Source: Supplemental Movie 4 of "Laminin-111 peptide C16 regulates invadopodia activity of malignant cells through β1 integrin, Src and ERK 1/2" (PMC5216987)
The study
The authors treat cultured human tumour cells with C16, a peptide from the laminin-111 γ1 chain, and study invadopodia (actin-rich protrusions that digest extracellular matrix) and the signalling pathways that may be involved.

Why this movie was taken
It tests the ERK 1/2 pathway in living CAL27 cells (human tongue squamous cell carcinoma). Cells express cortactin-GFP (green) and sit on Alexa 568-labelled gelatin (red); dark areas in the red layer are where gelatin has been digested. Both cells receive C16 (100 µg/ml). Top row: methanol, the vehicle control. Bottom row: U0126 (50 µM in the methods), a MEK1/2 inhibitor that blocks ERK phosphorylation. Left: overlay; right: gelatin alone. Cells were on gelatin for 3-6 h before confocal imaging, with at least ten Z sections per time point, every 15 min. Printed clocks run from 0 to about 11.5 h; the file has more frames than time points. Each row has its own scale bar, not clearly legible.

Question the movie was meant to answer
Does blocking MEK affect how C16-treated CAL27 cells digest the gelatin beneath them over time, and if so, how?

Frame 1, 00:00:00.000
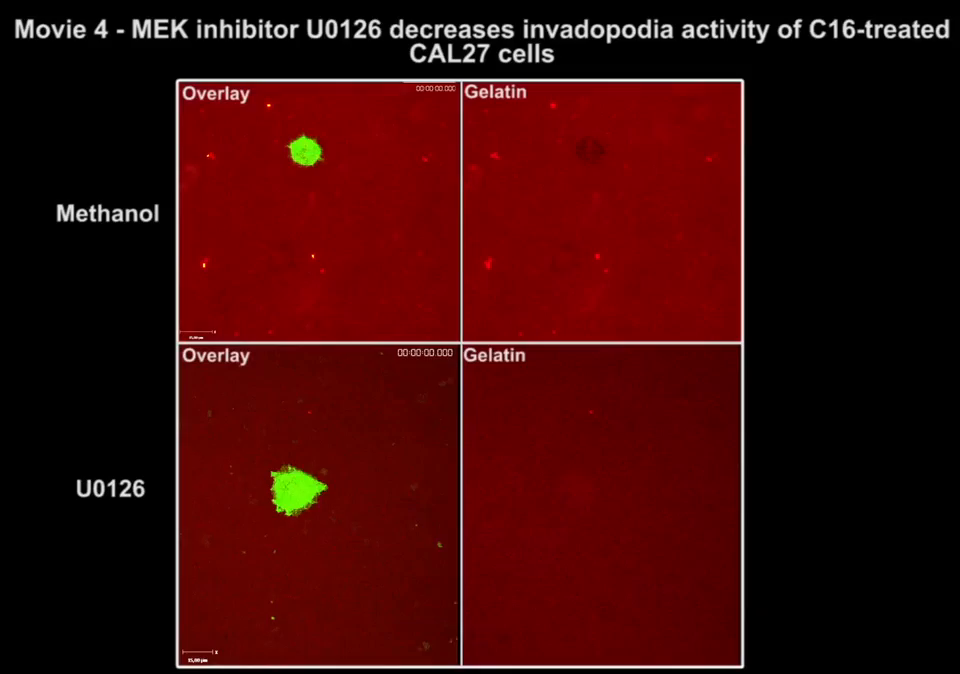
Each CAL27 carcinoma cell is a single invader resting on a thin matrix it can digest. Invadopodia form on the ventral membrane where cortactin helps the Arp2/3 complex build and stabilise branched actin. In other tumour cells, these cores then receive proteases, notably MT1-MMP, which cleave the matrix locally. Because cleaved gelatin loses its fluorescence, dark areas keep a cumulative record of proteolysis. C16, a laminin γ1 fragment, probably signals through integrins, and MEK-ERK is one candidate link to protrusion assembly or protease supply. U0126 tests that link by stopping MEK from phosphorylating ERK.

The two cells do not start from the same state. The vehicle cell is compact and roundish with short edge projections, and the gelatin beneath it is already faintly dark, so it has probably begun digesting during the 3-6 h before imaging, although cell pulling or shading could also dim the layer. The U0126 cell is well attached, with a ragged, cortactin-rich margin and one pointed extension, yet the gelatin under it looks intact. MEK inhibition has therefore not abolished spreading or peripheral protrusion. Cortactin-GFP is too bright over both cell bodies to resolve individual invadopodia, so growth of the gelatin loss will be the main test of their activity.

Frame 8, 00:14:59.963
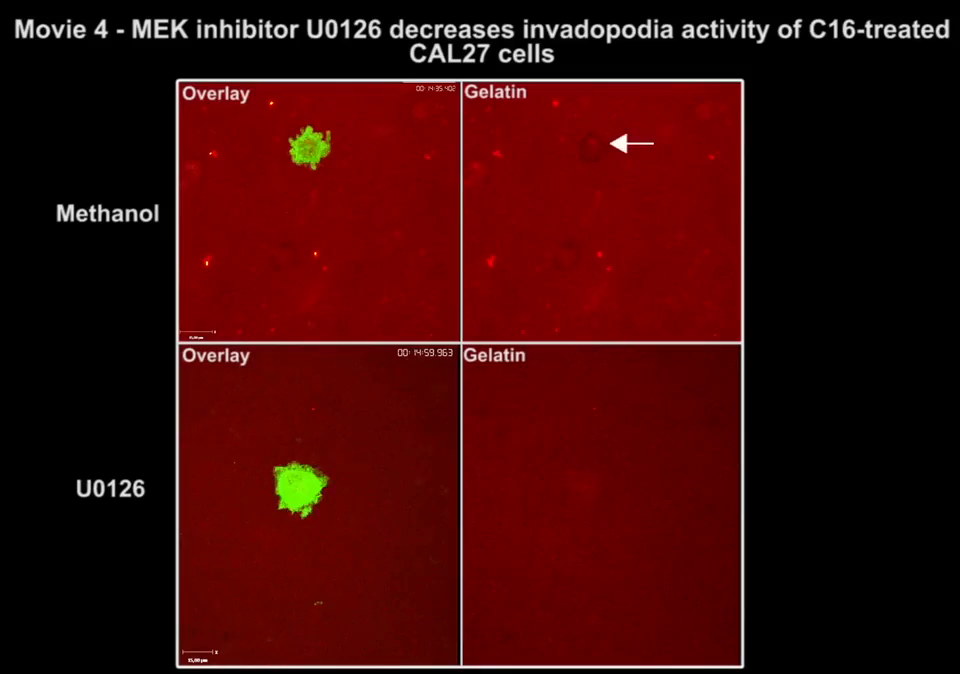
Both carcinoma cells remodel their edges within this 15-minute step, so MEK inhibition has not frozen peripheral actin. The vehicle cell opens from a compact disc into a broader, lobed shape with blunt cortactin-rich projections around its rim, probably Arp2/3-driven spreading. Its cortactin-GFP also falls over the centre, letting the gelatin show through. That fits thinning or cortactin moving outward, though a different focal depth could contribute.

The U0126 cell broadens and blunts its pointed extension while pushing out a new projection elsewhere on its margin; its body barely moves, so this is protrusion turnover rather than migration.

The gelatin under the vehicle cell (arrow) is now a faint ring with a paler centre, not a deeper hole. Cleaved gelatin cannot be restored this quickly, so part of the initial darkness was probably shading, pulling or focus rather than digestion. The gelatin under the U0126 cell still shows no clear loss, but one interval is too short to separate the treatments.

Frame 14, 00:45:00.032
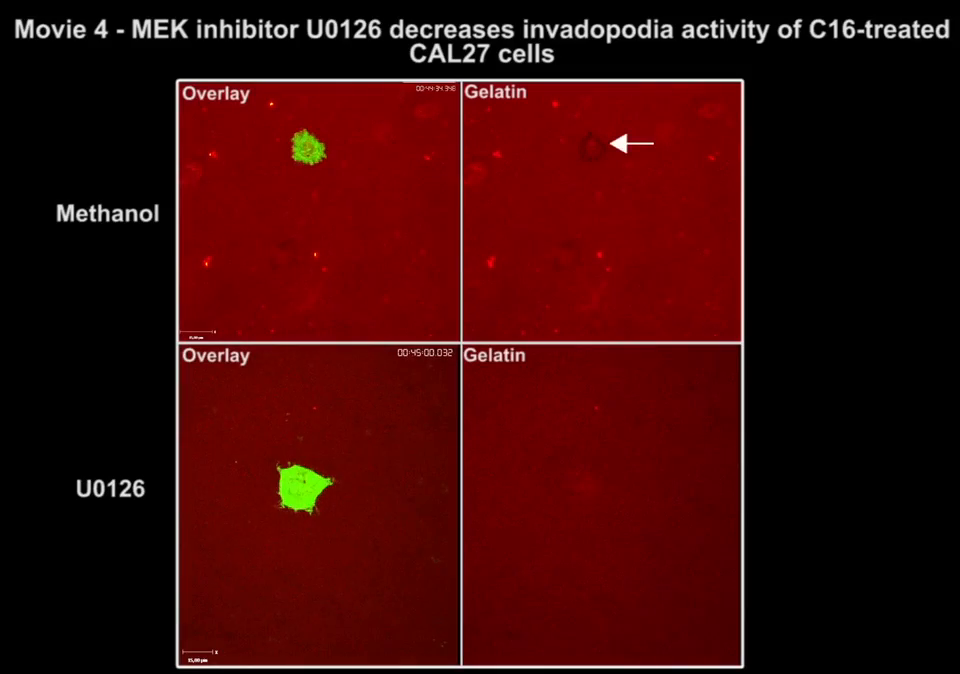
The U0126 cell has swapped a ruffling edge for a tense one. By 30 minutes it has withdrawn its ragged cortactin-rich fringe, and its margin now runs smooth or inwardly curved between pointed corners with fine spikes, probably retraction fibres. This is what actomyosin tension produces when adhesions hold the corners and branched actin no longer pushes between them. In other cells ERK phosphorylates the WAVE complex and cortactin to promote protrusion, so MEK inhibition could contribute. One corner still lengthens by 45 minutes, so protrusion is not abolished.

The vehicle cell also pulls in its lobes and becomes compact again, so its earlier spreading was transient, and retraction alone is not specific to the drug. Its rim stays rough and studded with short projections, however. The gelatin ring beneath it persists and looks slightly sharper, which makes local digestion more likely, though compression or shading remains possible. The gelatin under the U0126 cell still shows no dark loss.

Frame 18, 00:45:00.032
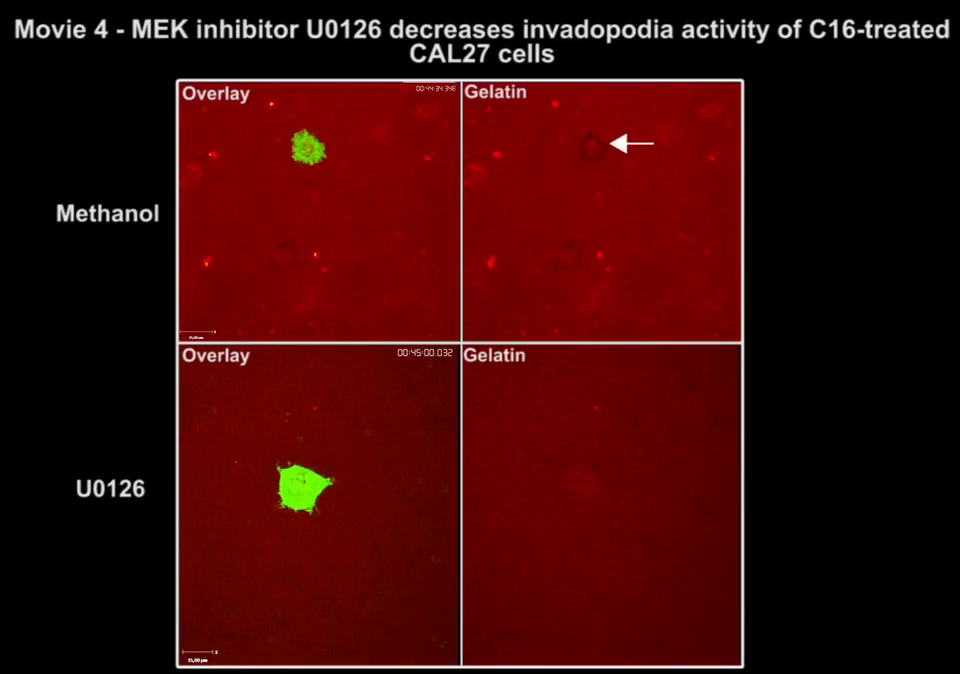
Neither carcinoma cell has had time to act, because both clocks still show about 45 minutes and these frames repeat one time point. The unchanged cell outlines and gelatin therefore say nothing about stable adhesions or stalled invadopodia.

The held view does sharpen the comparison of the matrix. The gelatin beneath the U0126 cell is slightly brighter than its surroundings, whereas the vehicle cell lies over a faint dark ring. Proteolysis would dim the layer, so this brightening gives no sign of net digestion under the MEK-inhibited cell. The cell may be gathering gelatin inward by traction or holding internalised fragments, though bleed-through from its very bright cortactin-GFP could also contribute and might hide small losses.

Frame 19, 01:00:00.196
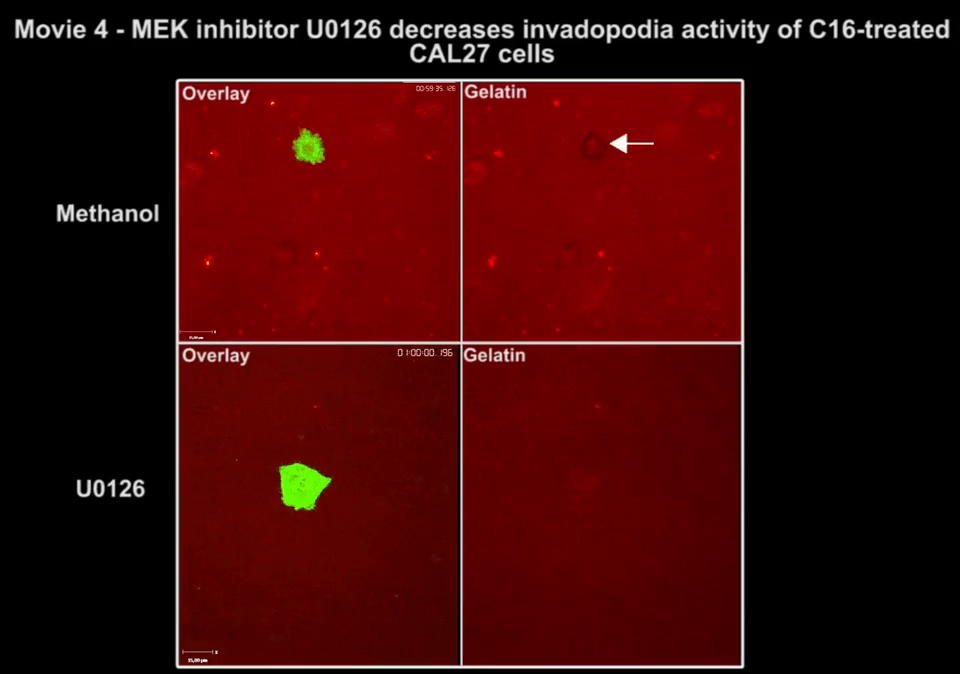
The U0126 cell clears most of the fine spikes from its corners while its body stays anchored in the same polygon. The upper corner and the long point are now clean-edged, and the lower margin has become a low, blunt ruffle. The spikes were probably resorbed, or partly overtaken by small advances of membrane between them, although a shift in focus could hide some of them. Taut sides between fixed corners suggest that adhesions still balance contractile tension. The long corner has stopped extending, so its earlier growth was brief. With MEK inhibited, the edge still remodels locally without carrying the cell anywhere.

The vehicle cell also stays in place but keeps a knobbly rim, with less cortactin-GFP over its centre. The gelatin ring beneath it persists without clearly widening or deepening, so this interval gives no measurable new digestion. The gelatin under the U0126 cell remains slightly bright, again with no visible loss. One hour is still too early to judge proteolysis from this pair.

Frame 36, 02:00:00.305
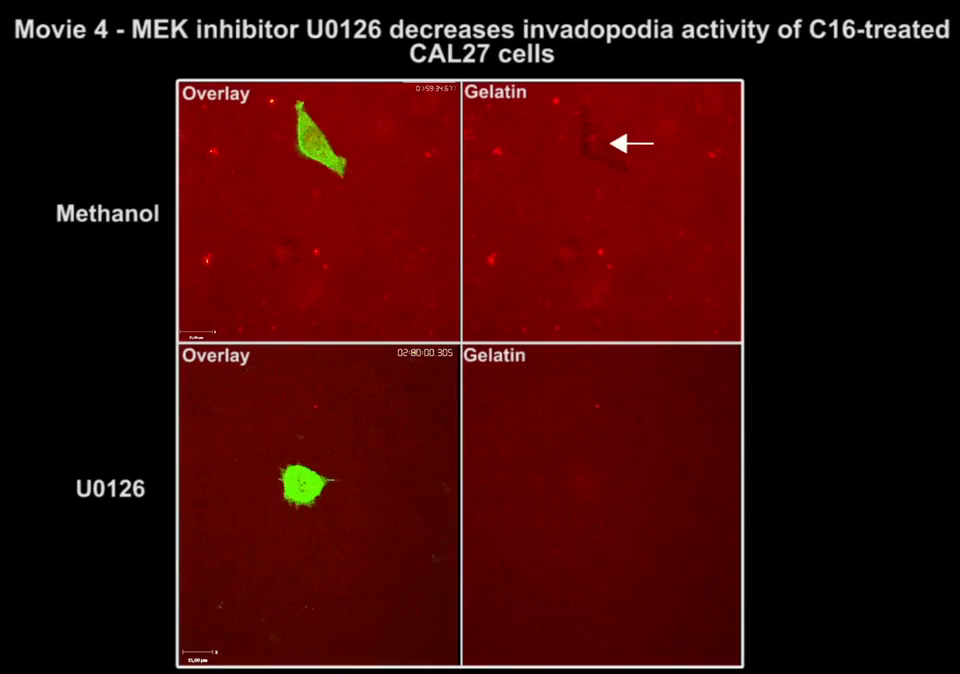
The two C16-treated cells now diverge in shape: the vehicle cell polarises while the U0126 cell contracts. Within 15 minutes the vehicle cell pushes out one arm, then a second at the opposite pole, and by two hours it is a long wedge with cortactin-rich ends. This is probably Arp2/3-driven protrusion, with new adhesions stretching the body between the ends.

The U0126 cell pulls in its corners and rounds up in place. Fine spikes remain around its margin, and a thin strand is left where the long corner stood, probably a retraction fibre still attached to the matrix. Its anchors were therefore temporary, and contraction now outweighs spreading, though one cell cannot pin this on MEK inhibition.

The dark gelatin ring under the vehicle cell has become an elongated band following its new edge, and part of the old ring has faded. Because digestion cannot reverse, this weakens my earlier view that the ring favoured proteolysis; shading or matrix deformation contributes, although new digestion under the arms is possible. The gelatin under the U0126 cell still shows no loss.

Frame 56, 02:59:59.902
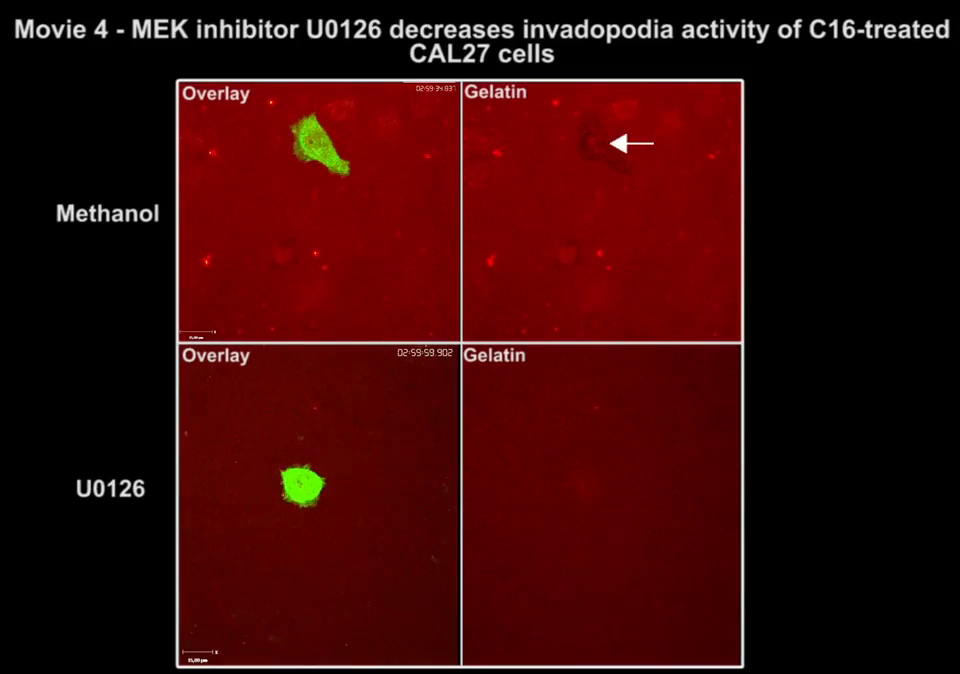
The vehicle cell trades its two-armed wedge for a front-heavy shape: over the hour its narrow upper arm blunts, ruffles and is drawn back, while the body behind it broadens and the opposite arm remains as a short, thick tail. Branched actin is probably being redistributed from one tip to a wide, rough margin. The body hardly moves, so this polarity has not yet become migration.

The U0126 cell loses its thin strand within 15 minutes, as expected if a retraction fibre detached or was resorbed. It then stays compact, with only low ruffles and short projections at its rim. MEK inhibition still permits small edge movements, but this cell does not respread.

The dark gelatin under the vehicle cell now expands: it covers about two-fifths more area than at 02:00, slightly more than its earlier peak at 01:30, while the cell's footprint grows by only about a tenth. It fills in beneath the body and tail, which fits new digestion there. The narrow strips left by the withdrawing arm, however, are no longer dark, so shading or reversible deformation still explains part of it. Gelatin under the U0126 cell shows no loss.

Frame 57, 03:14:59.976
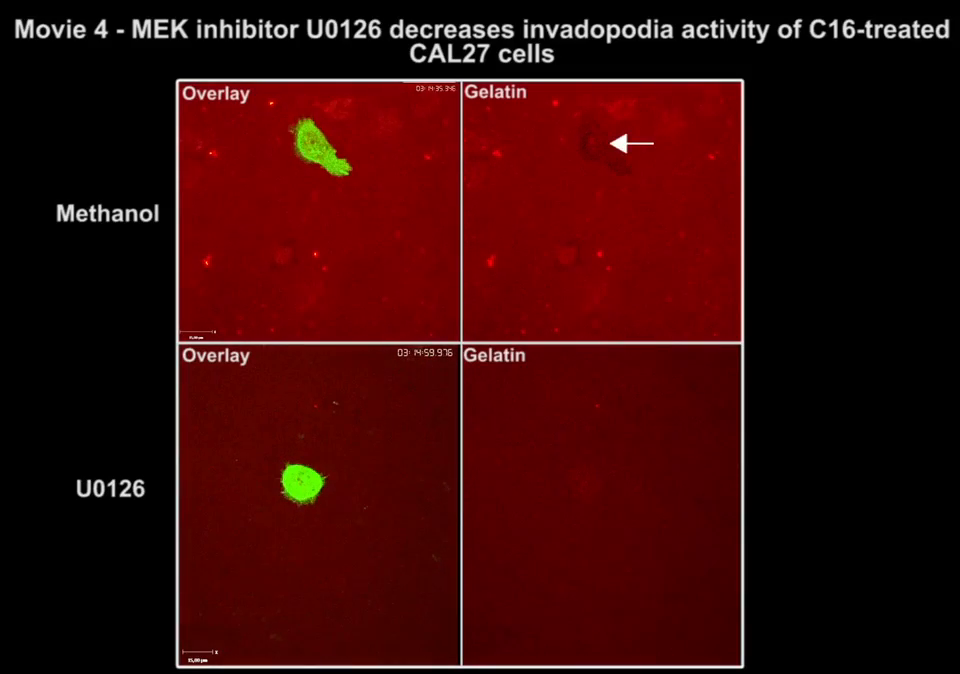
Both cells draw in broad parts of their margins over these 15 minutes, but the vehicle cell keeps its polarity while the U0126 cell loses more of its corners. The vehicle cell's wide, rough body narrows to a smoother oval, and a waist now separates it from the opposite arm, which ends in a blunt, knobbly lobe. Contraction probably acts on the body while adhesions hold the arm, where cortactin-rich actin may still be ruffling.

The U0126 cell withdraws the ruffles along its upper edge and becomes rounder, leaving short spikes at its sides and a low fringe below. Those spikes could be retraction fibres or small filopodia. More small cortactin-poor spots show in its body, perhaps vesicles excluding the GFP, though a focal shift could also reveal them.

The dark gelatin still traces the vehicle cell's body and arm without clearly deepening, so new digestion cannot be claimed. Gelatin under the U0126 cell remains without visible loss.

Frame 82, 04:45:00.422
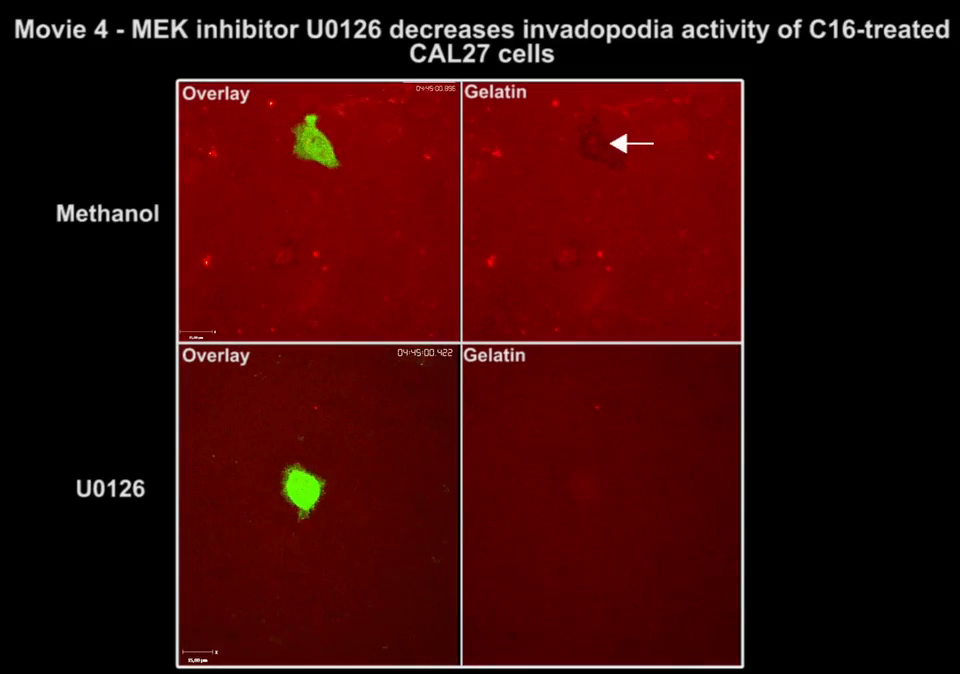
The vehicle cell reopens the pole it had abandoned, while the U0126 cell tightens its body within a thin fringe. The vehicle cell shortens its thick arm into a tapered tail by about 03:45, and its footprint shrinks by nearly a fifth over the interval. It then sends a narrow, cortactin-rich arm from the opposite pole by 04:15, which lengthens by 04:30 and has begun to shorten into a knob by 04:45. Its actin machinery probably keeps testing directions without adhesions that last.

The U0126 cell narrows its bright, thick body. The dimmer fringe partly covers its former footprint, so it probably combines retraction fibres with thin membrane left behind. At the lower pole, however, the fringe reaches new ground, and the cell gains about twice the area it gives up, which indicates fresh protrusion. MEK inhibition therefore still permits limited outgrowth.

Gelatin beneath the vehicle cell is darkest at about 03:45 and then eases slightly, while its dark area stays nearly constant although the cell has become smaller. Continued local digestion would fit, but so would stronger shading or pressing by a narrower, thicker cell. No loss appears under the U0126 cell.

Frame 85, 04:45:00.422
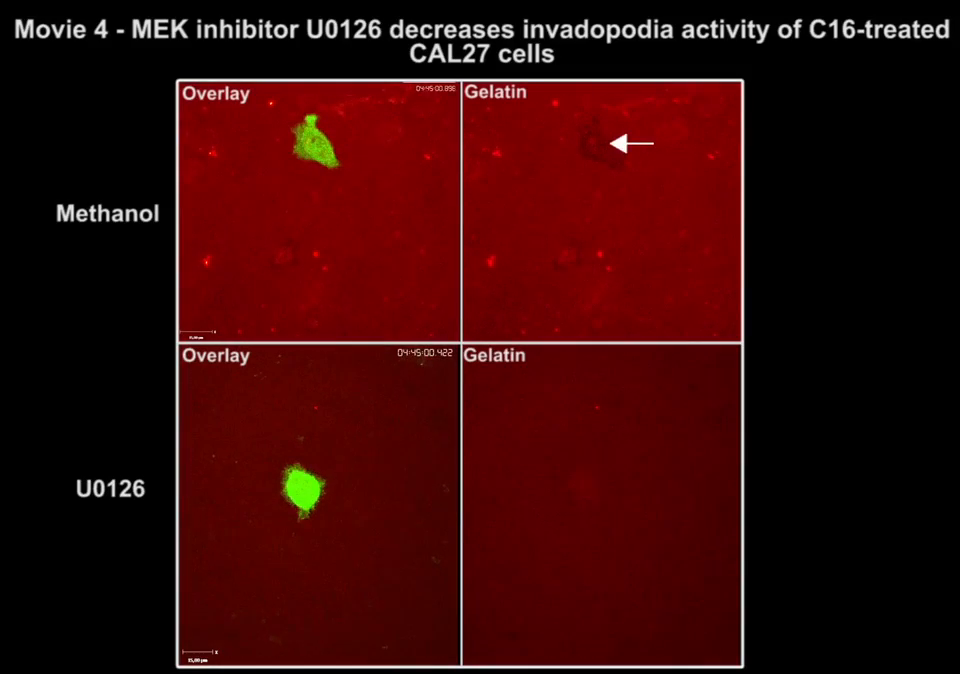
Neither cell has had time to act: both clocks still read about 04:45 and this is the same time point held, so the unchanged arm, fringe and gelatin tell us nothing about stable adhesions or stalled invadopodia.

The held view does add a caution about the matrix. Away from the vehicle cell, the gelatin carries another small pale patch with a partly dark rim, and no cortactin-GFP cell lies over it. An unlabelled cell could be shading, pulling or digesting the layer there, or the patch could be an older defect. A dark rim alone therefore does not identify invadopodia of the labelled cell.

Under the U0126 cell, the slightly bright gelatin roughly matches the thick, GFP-rich body, which fits bleed-through or gelatin held by the cell. It still shows no dark loss, but a small loss could be masked.

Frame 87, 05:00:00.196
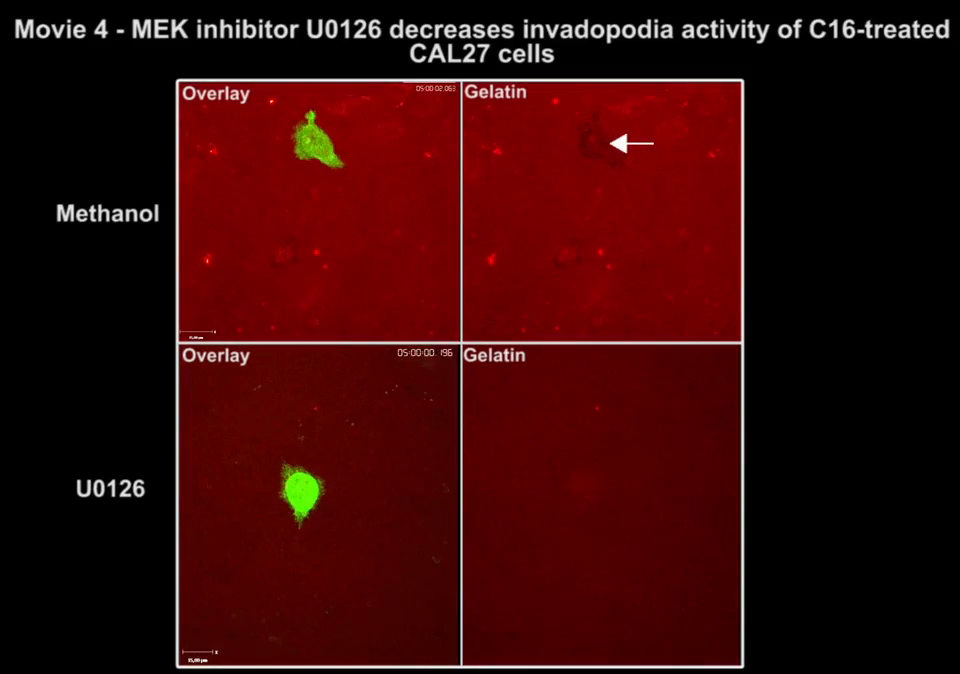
The U0126 cell rounds its thick body into a teardrop while its thin fringe draws out at two opposite corners. The body's upper edge pulls back, leaving a dim, cortactin-poor skirt there, yet this skirt and the tapering lower tip both reach slightly beyond the previous outline. Body contraction alone would not explain that, so local actin-driven outgrowth probably continues with MEK inhibited, with retraction fibres contributing to the part left behind. More cortactin-poor spots show in the upper body, probably vesicles, though a focal shift could reveal them too.

The vehicle cell keeps its upper arm as a small knob on a narrow neck and extends its opposite end into a more distinct tail. It is again pulled between two poles, so the polarity reversal I described has not settled into one direction.

The gelatin stays dark around the vehicle cell without clear expansion, and no dark loss appears under the U0126 cell. Both cells therefore change shape faster than any measurable digestion.

